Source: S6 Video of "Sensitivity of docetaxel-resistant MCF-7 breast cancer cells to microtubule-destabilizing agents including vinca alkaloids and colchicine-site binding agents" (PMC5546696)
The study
The authors compare human MCF-7 breast cancer cells selected for docetaxel resistance (MCF-7TXT) with non-resistant controls passaged without drug (MCF-7CC), testing how each responds to drugs that act on microtubules.

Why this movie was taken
It is the MCF-7TXT half of a pair with colchicine, a drug that binds soluble tubulin dimers; S5 Video shows MCF-7CC. Green is GFP-tagged α-tubulin, introduced with a BacMam reagent 24 h earlier, so not every cell need express it. Blue marks nuclei, probably the live DNA dye Hoechst 33342, though the paper does not name it for this assay. Single panel, deconvolved DeltaVision fluorescence. Colchicine is 10 µM in the caption and text (the figure legend says 2 µM). Images are stated to be every 3 min, from about 5 min after drug addition to 2 h; the number of distinct frames does not clearly match this. No clock or scale bar is visible in the two frames supplied.

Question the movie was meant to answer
Does the microtubule network of these cells change during colchicine treatment, and if so how and when?

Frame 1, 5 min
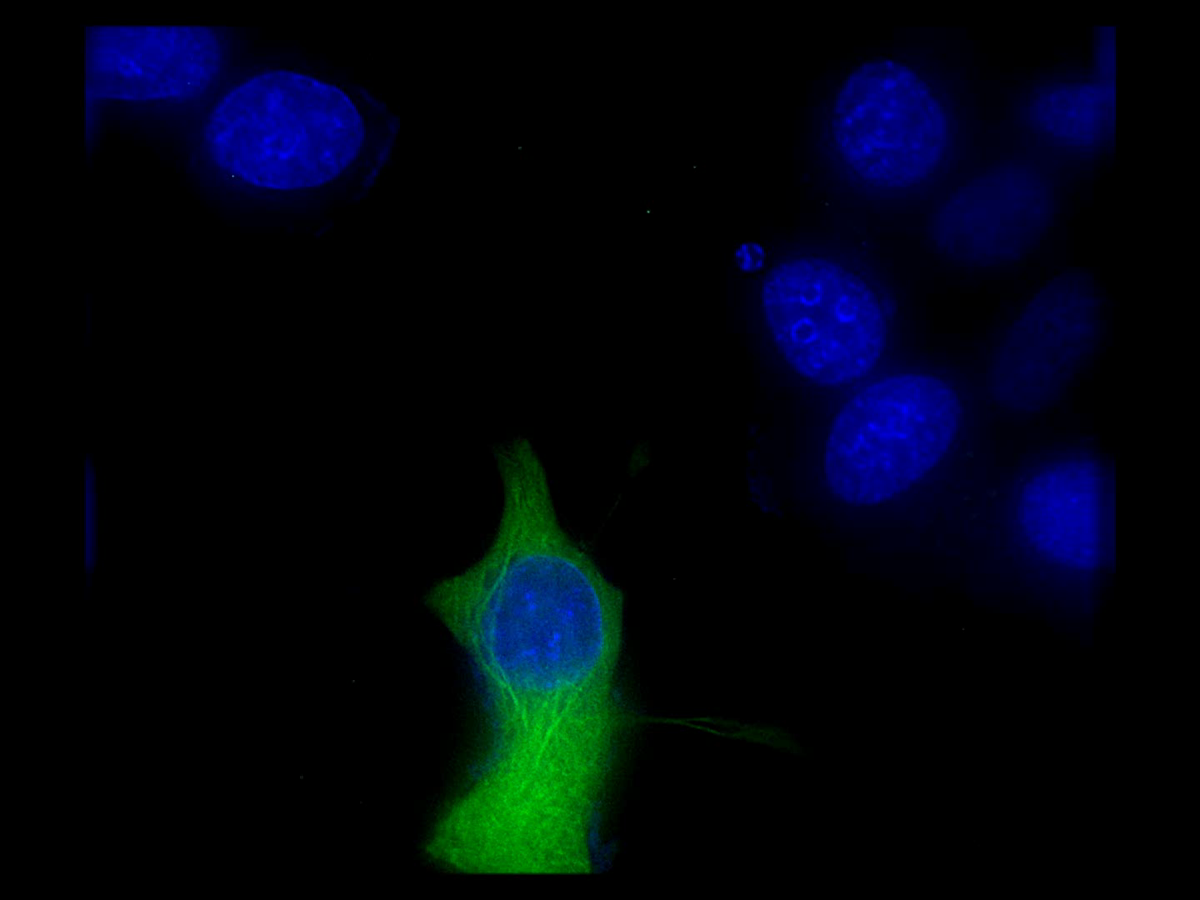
Microtubules in these MCF-7TXT breast cancer cells are polymers of α/β-tubulin dimers that constantly exchange with a soluble pool, normally supporting cell shape and transport, and building the spindle at division. Colchicine binds the dimers, and the complexes then poison growing ends, so the network should shrink as older polymer turns over. Binding is known to be slow, and stable microtubules resist longer. Docetaxel-resistant cells often also carry drug-efflux pumps such as ABCB1, which can export colchicine, so the test is whether enough drug acts inside the cell to dismantle the array.

About 5 min into treatment, the one clearly expressing cell still has a polymerised network: GFP-α-tubulin marks long filaments or bundles that curve around the nucleus and run into the tapering extension. Finer processes at its side also carry tubulin. The diffuse signal elsewhere probably combines free dimers with unresolved or out-of-focus microtubules, and without a pre-drug frame, early loss cannot be excluded.

The nuclei look interphase, with smooth outlines, uncondensed chromatin and, in one neighbour, DNA rims probably surrounding nucleoli. A small DNA-positive body beside that nucleus may be a micronucleus or a dead-cell fragment. The neighbours' microtubules are unlabelled, so the answer rests on one cell.

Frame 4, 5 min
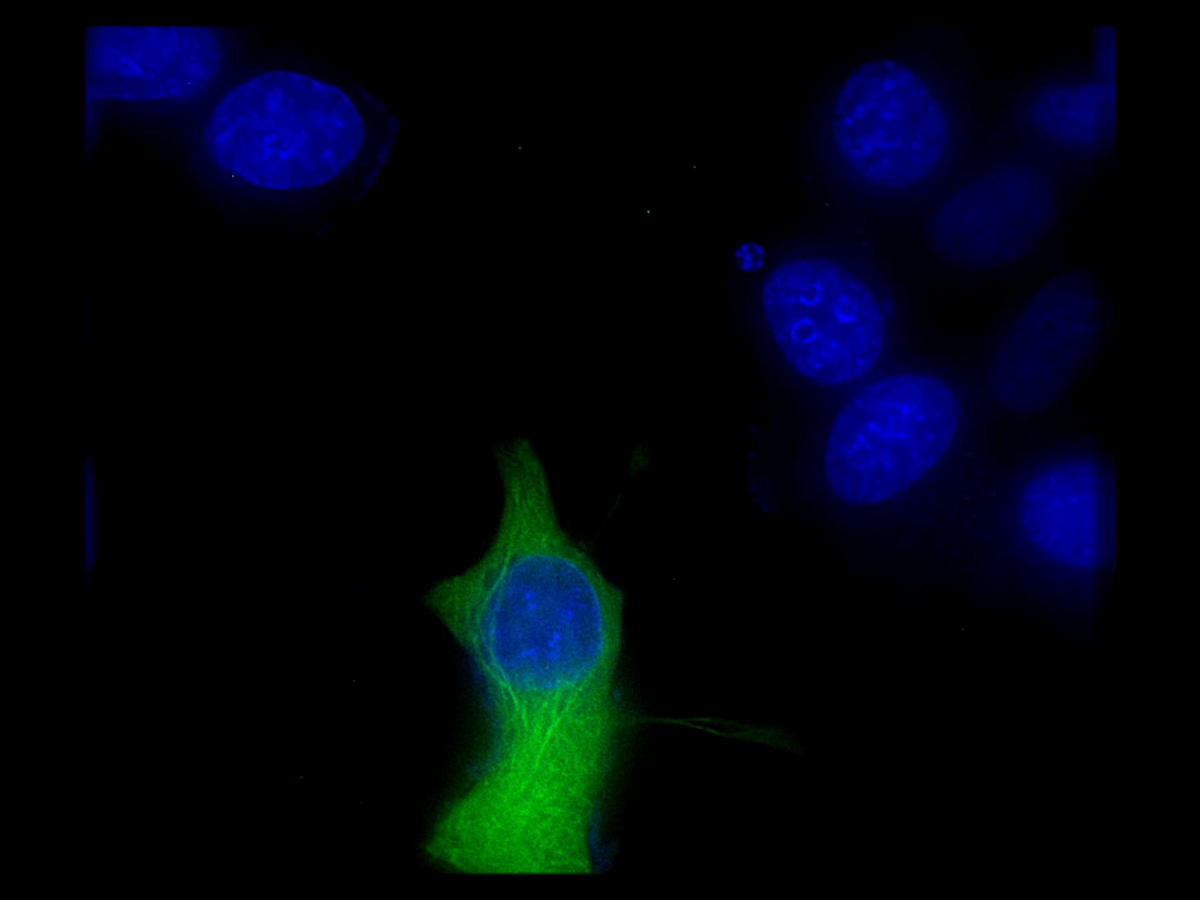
The microtubule array of the expressing cell has not visibly changed: the same GFP-α-tubulin filaments curve around the nucleus and run into the tapering extension, and the thin side process keeps its tubulin-containing strands. The neighbouring nuclei also keep the same chromatin pattern and perinucleolar rims.

This says little about colchicine resistance. Both views carry the 5 min label, and even an untreated interphase network usually shifts within a few minutes as ends grow and shrink and filaments bend. Such an exact match therefore probably means the same recorded time point is being shown, rather than polymer frozen or protected from the drug. The cell still offers only a starting state, with bundles intact early in treatment. Whether slow drug binding, stable polymer or efflux is delaying disassembly can be judged only from later time points.

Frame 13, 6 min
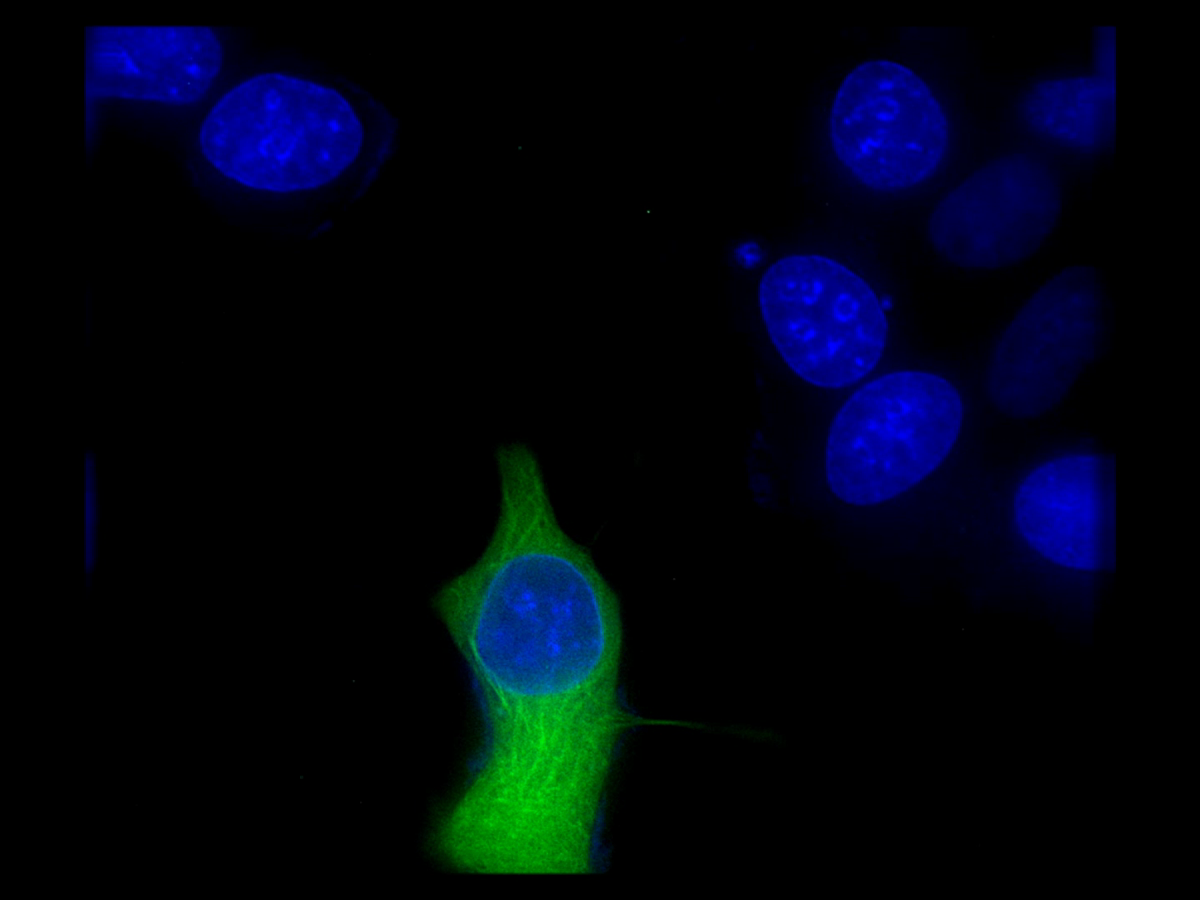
The expressing cell still holds a polymerised microtubule network: GFP-α-tubulin filaments run along the cytoplasm below the nucleus and into the tapering extension, and a few hug the nuclear edge. Colchicine has therefore not collapsed the array at this early stage, as slow binding, stable polymer or efflux would each allow.

Fewer filaments are seen curving beside the nucleus, the side process shows one strand rather than several, and the finest process near the nucleus has almost vanished. This is probably not early disassembly. Nuclei across the field, including those of unlabelled cells, widen together and show new chromatin and perinucleolar detail, and a second small DNA body appears beside one nucleus. A focal shift toward the nuclear midplane explains all of this, since it would lose thin processes lying on the substrate. Some real retraction or depolymerisation in those processes remains possible. The chromatin stays interphase.

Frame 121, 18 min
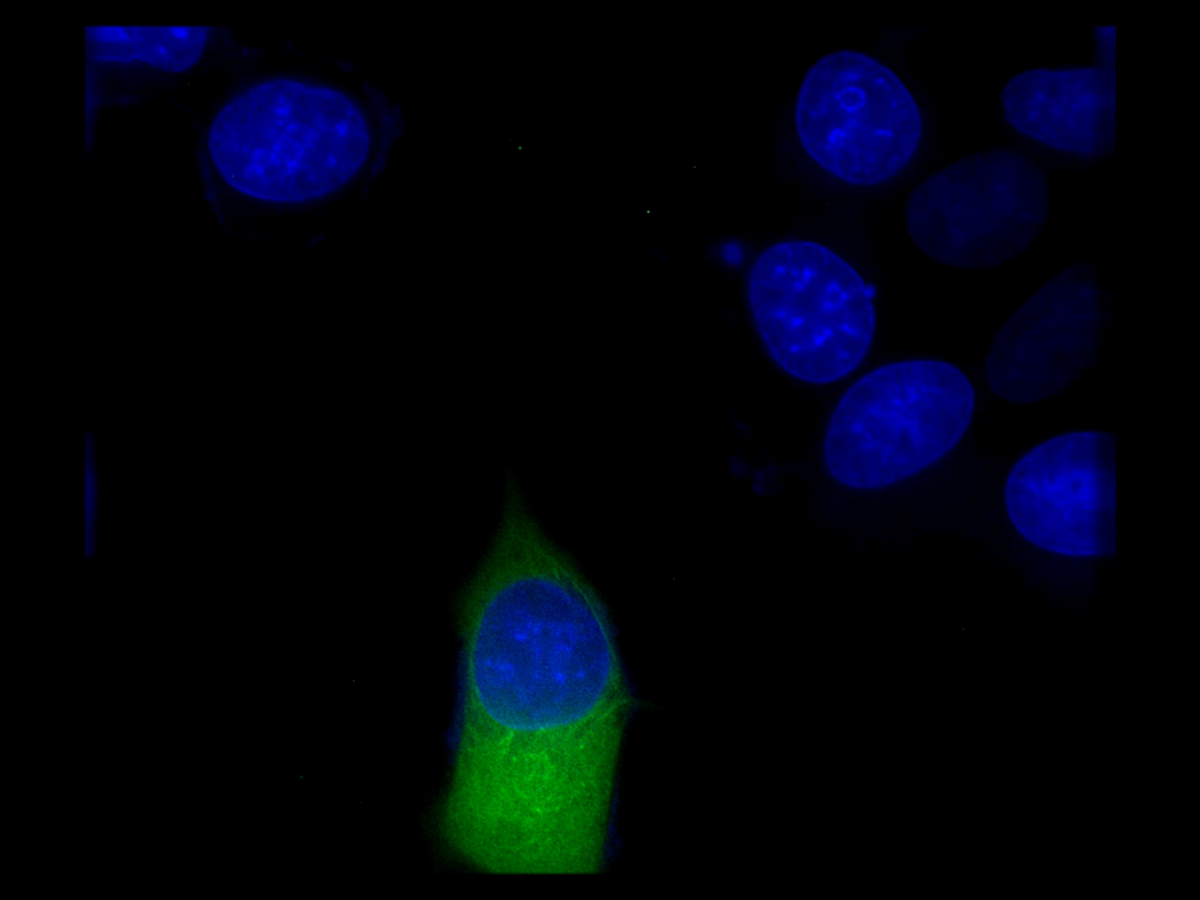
The expressing cell is probably beginning to lose its long microtubules. At 6 min, GFP-α-tubulin formed long parallel filaments below the nucleus; by 18 min that region holds mostly shorter, curved strands and speckle in a diffuse haze, as expected if colchicine-tubulin complexes block regrowth and dimers return to the soluble pool. Disassembly is incomplete, since filaments still skirt one side of the nucleus and converge at the base of the side process.

Some edges also draw in. The pointed lobe beside the nucleus is gone by about 13 min, and the side process loses its visible tubulin from the outer end inward until a stub remains, while the cell body dims by less than a fifth. The tapering extension thins to a faint point but also loses its sharp outline, so its tubulin may be leaving the focal plane rather than withdrawing. The nucleus shifts toward the cell body, against the drift of nearby neighbours. In other breast cancer cells, microtubule disassembly releases GEF-H1 and raises RhoA-driven contractility (PMC7399486), which may be happening here.

Focus is still drifting, as the DNA body beside one neighbour blurs, so some filament loss may be optical.

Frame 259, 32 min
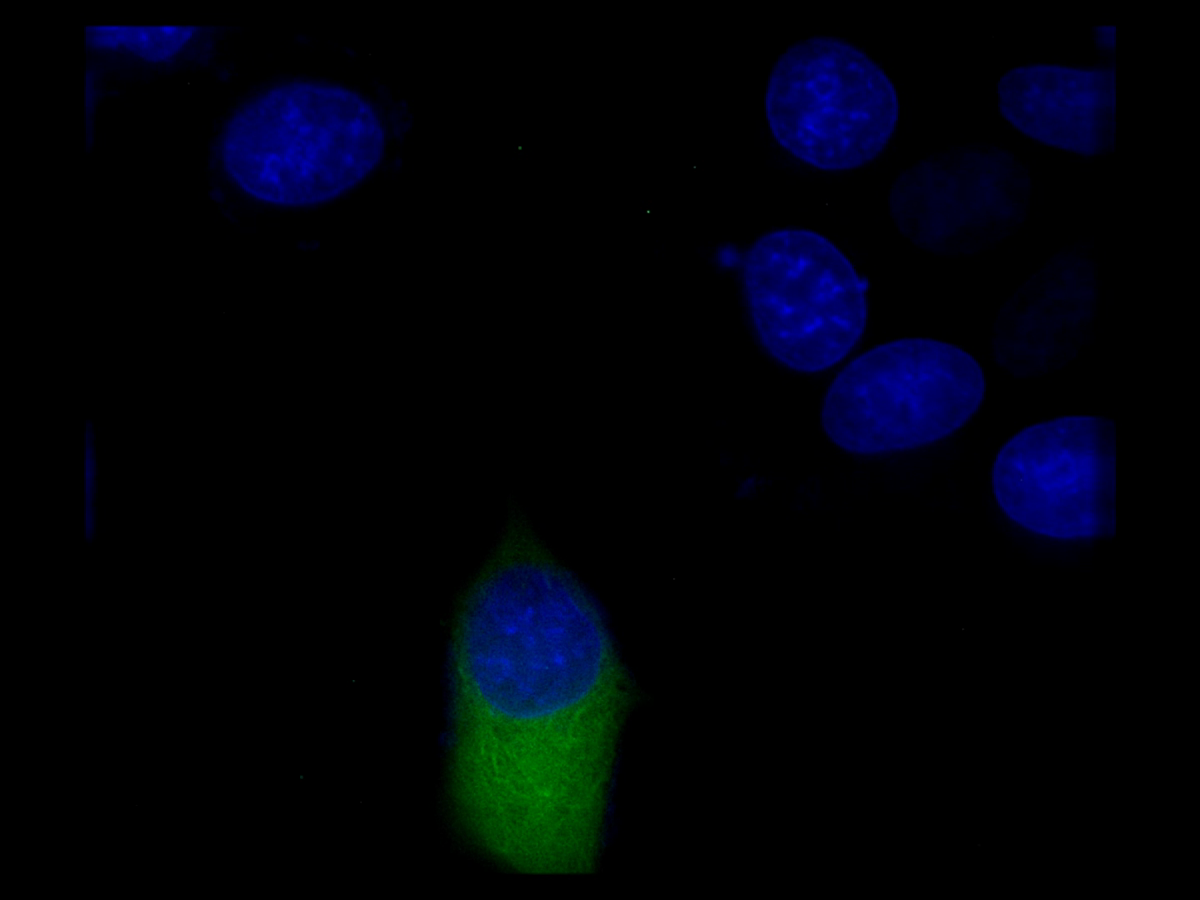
Colchicine has still not cleared the microtubules of the expressing cell by 32 min. Fine, wavy GFP-α-tubulin filaments mesh through the cytoplasm below the nucleus, a few of them still straight and traceable. The longer tracks along the nuclear flank and at the base of the side process fade into haze. This fits gradual loss of dynamic polymer while a more stable subset persists, but efflux limiting the drug inside the cell would look similar. Overall dimming, by about a quarter since 18 min, cannot be read as depolymerisation, because freed GFP-tubulin stays in the cell; nuclear DNA dims too, so bleaching probably contributes.

The cell margin changes slowly: the side process blunts to a corner and the lower corner of the cell body rounds off. The tapering extension looks shorter and fainter, though dimming alone could push its thin tip below visibility. Contractility remains a plausible cause of the retraction at the corners. The nucleus now moves back toward the extension, roughly with its neighbours, so its earlier shift is weak evidence for pulling. The unlabelled nuclei shift and change outline individually but stay interphase, with no chromatin condensation.

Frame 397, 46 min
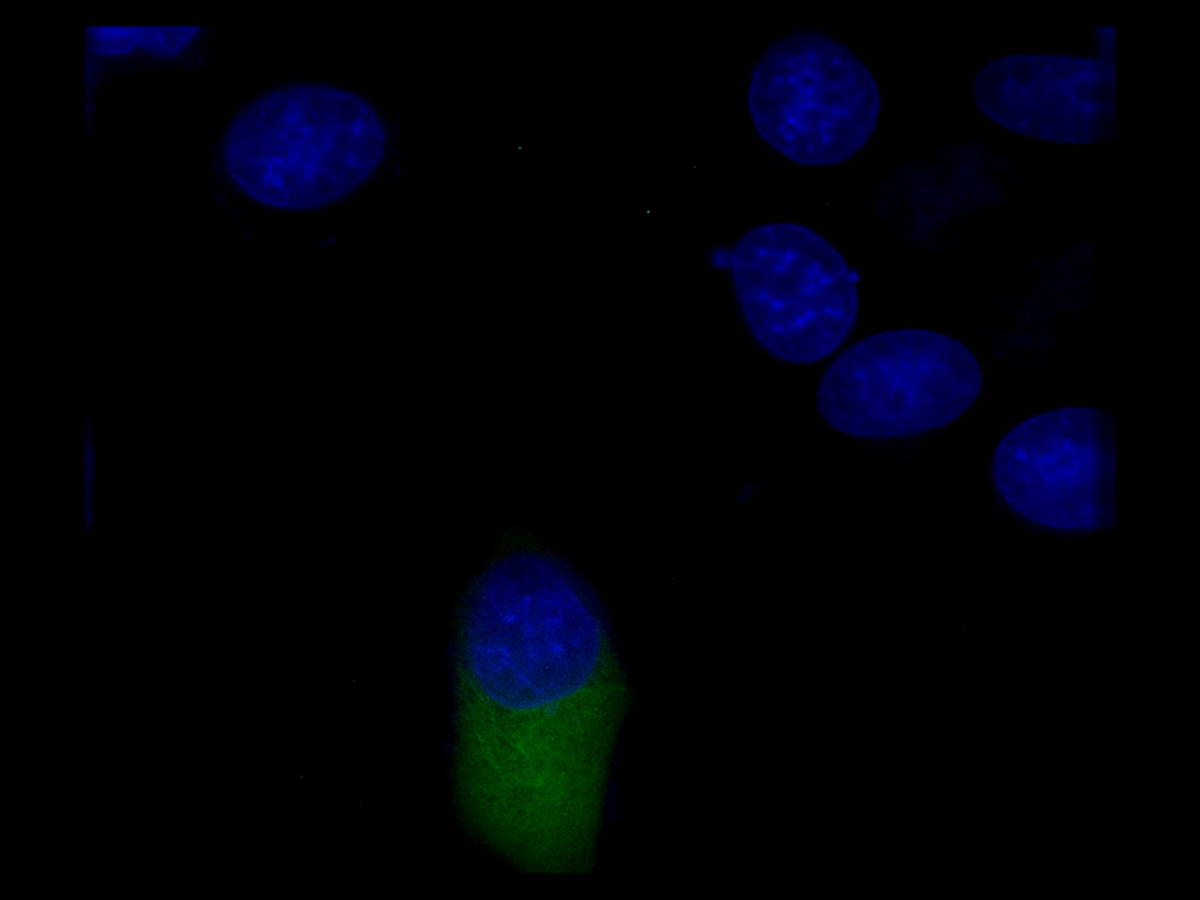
Colchicine appears to be thinning the remaining microtubule array gradually rather than collapsing it. The wavy GFP-α-tubulin mesh below the nucleus gives way to sparser strands in a smooth haze, with a few longer filaments, including two oblique ones, still crossing the cytoplasm near the nucleus. This fits net loss of dynamic polymer into the soluble pool while some microtubules resist longer. GFP dims by about a third in this interval and DNA dims less, so bleaching could exaggerate the loss by hiding thin filaments.

The tapering extension fades from a point to a faint, blunt cap over the nucleus. The thin cytoplasm there may simply have dropped below visibility, as the faintest neighbouring nuclei are also doing, so withdrawal is not established. The side corner stays nearly put, so the cell is not rounding as a whole.

The nucleus moves slightly toward the fading tip, as several neighbours move similarly, so this is not specific to the cell. One neighbour's nucleus closes on its small DNA body until the two touch. The body began as a separate object with a gap, which favours a micronucleus meeting the nucleus over a growing bleb. Chromatin remains interphase.

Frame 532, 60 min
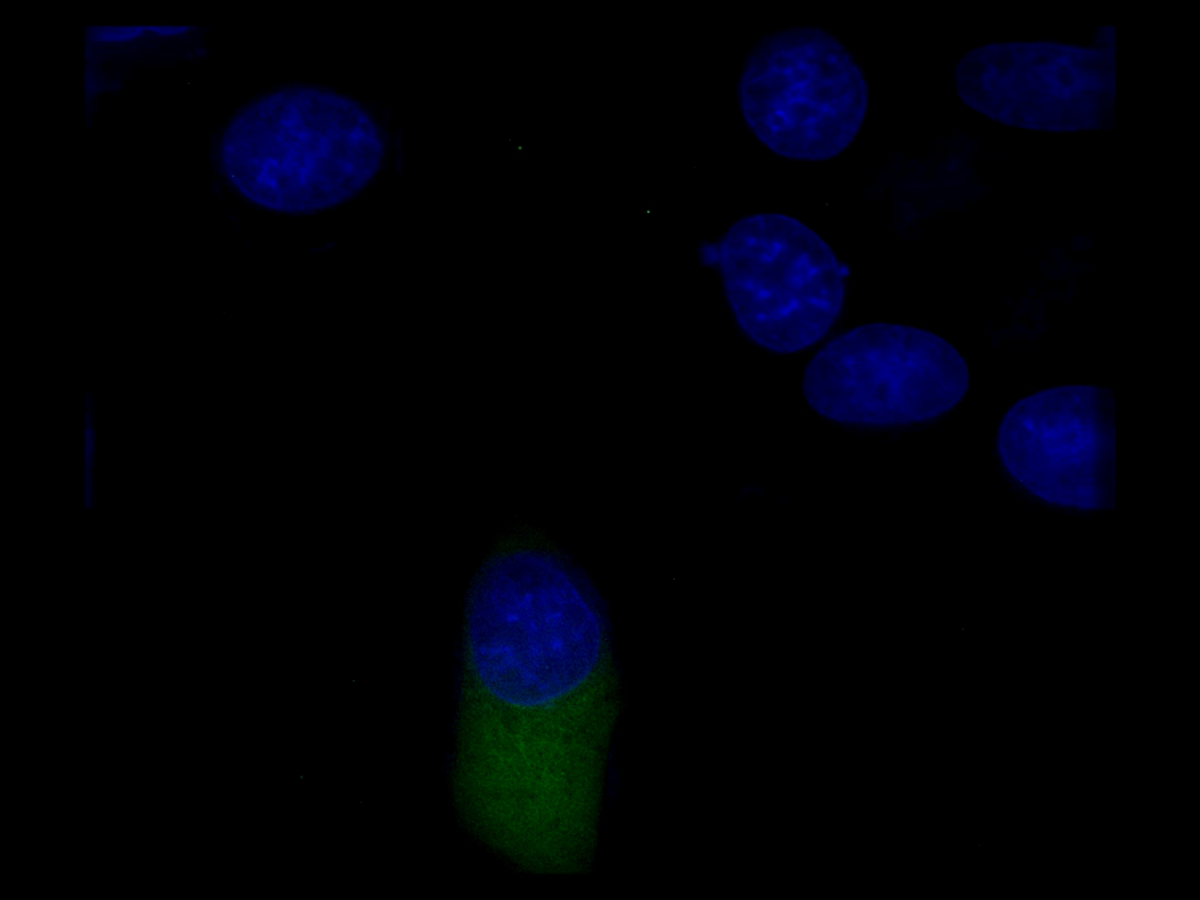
Colchicine has not emptied the expressing cell of microtubules by 60 min. A few oblique GFP-α-tubulin strands below the nucleus, seen at 46 min, can still be followed through a dim, grainy haze. The remnant therefore turns over slowly, as expected of stable microtubules that lose few dimers, or of a cell whose efflux limits the drug. Any further loss in this interval is hard to judge, because the signal dims by about another fifth and thin filaments would vanish into noise first.

The side corner draws in a little and smooths, while the far cell body barely changes and only a faint cap remains visible over the nucleus. Retraction is therefore local, probably where microtubules no longer support a protrusion or contractility wins.

One neighbour's two DNA bodies travel with its nucleus, and the larger now touches the nuclear edge, consistent with a micronucleus pressed against it or a connected bleb. Neighbouring nuclei drift and turn slightly without condensing, so no cell enters mitosis.

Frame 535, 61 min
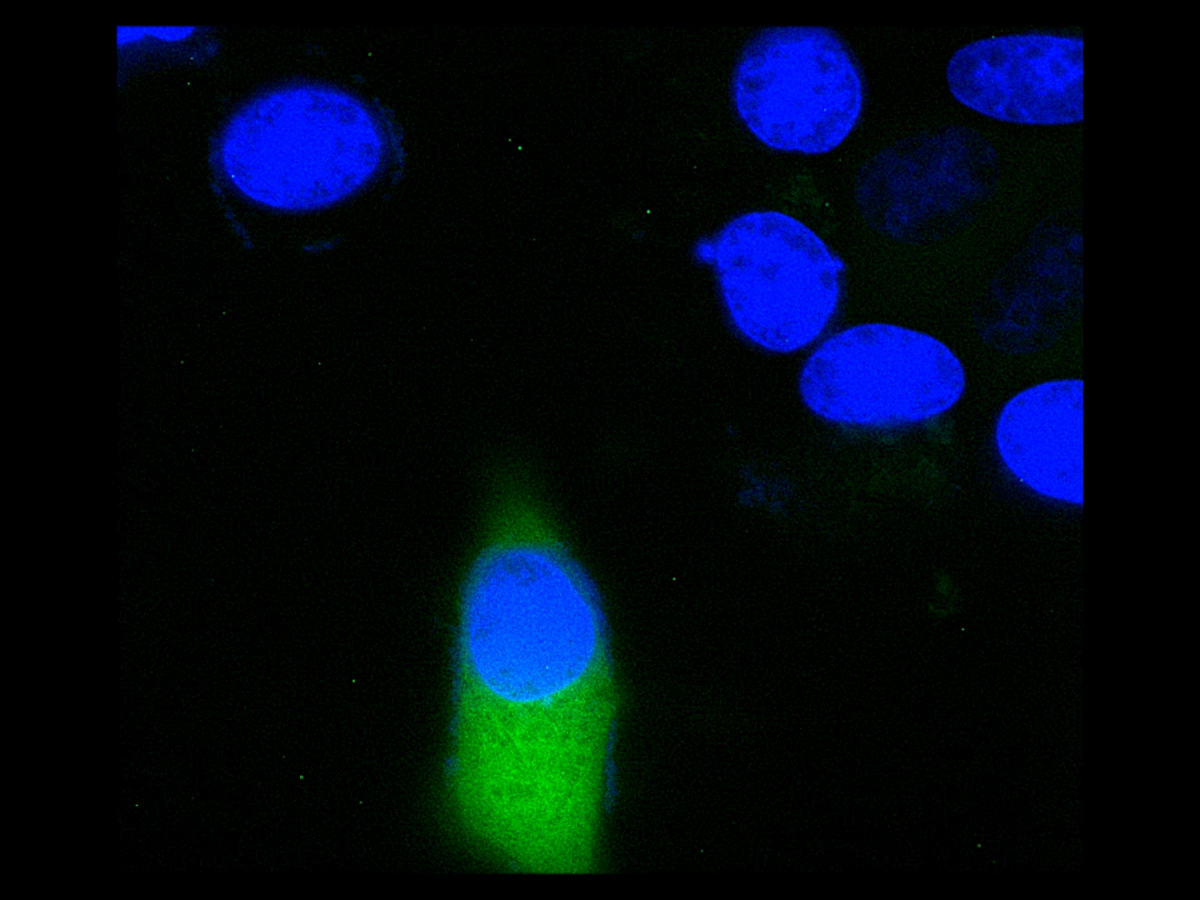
The expressing cell probably did not change in this minute. GFP-α-tubulin and DNA brighten together in every cell while outlines stay almost the same, so this is a change in display or acquisition, not new tubulin or regrown polymer.

The same oblique GFP-α-tubulin strand is seen below the nucleus before and after the change, so at least one long microtubule or bundle survives an hour of colchicine. Elsewhere the cytoplasm is a grainy haze. Contrast fell together with the change, because background haze is no longer suppressed, so the weaker strands here do not show a sudden loss of polymer. A large diffuse pool is likely, but its share cannot be measured.

Tubulin also reaches well past the nucleus in a soft, tapering tip. The extension had therefore not withdrawn; its thin cytoplasm had faded below visibility, and its blur suggests it lies out of focus. A faint tubulin trail also lies where the side process used to run, so a thin remnant of that process probably persists beyond its stub.

Two faint neighbouring nuclei reappear, so they had dimmed rather than left. Nuclear outlines remain smooth and interphase-like, though saturation of the DNA signal hides chromatin detail. Weak patches near unlabelled cells may be low expression or autofluorescence, and show no filaments.

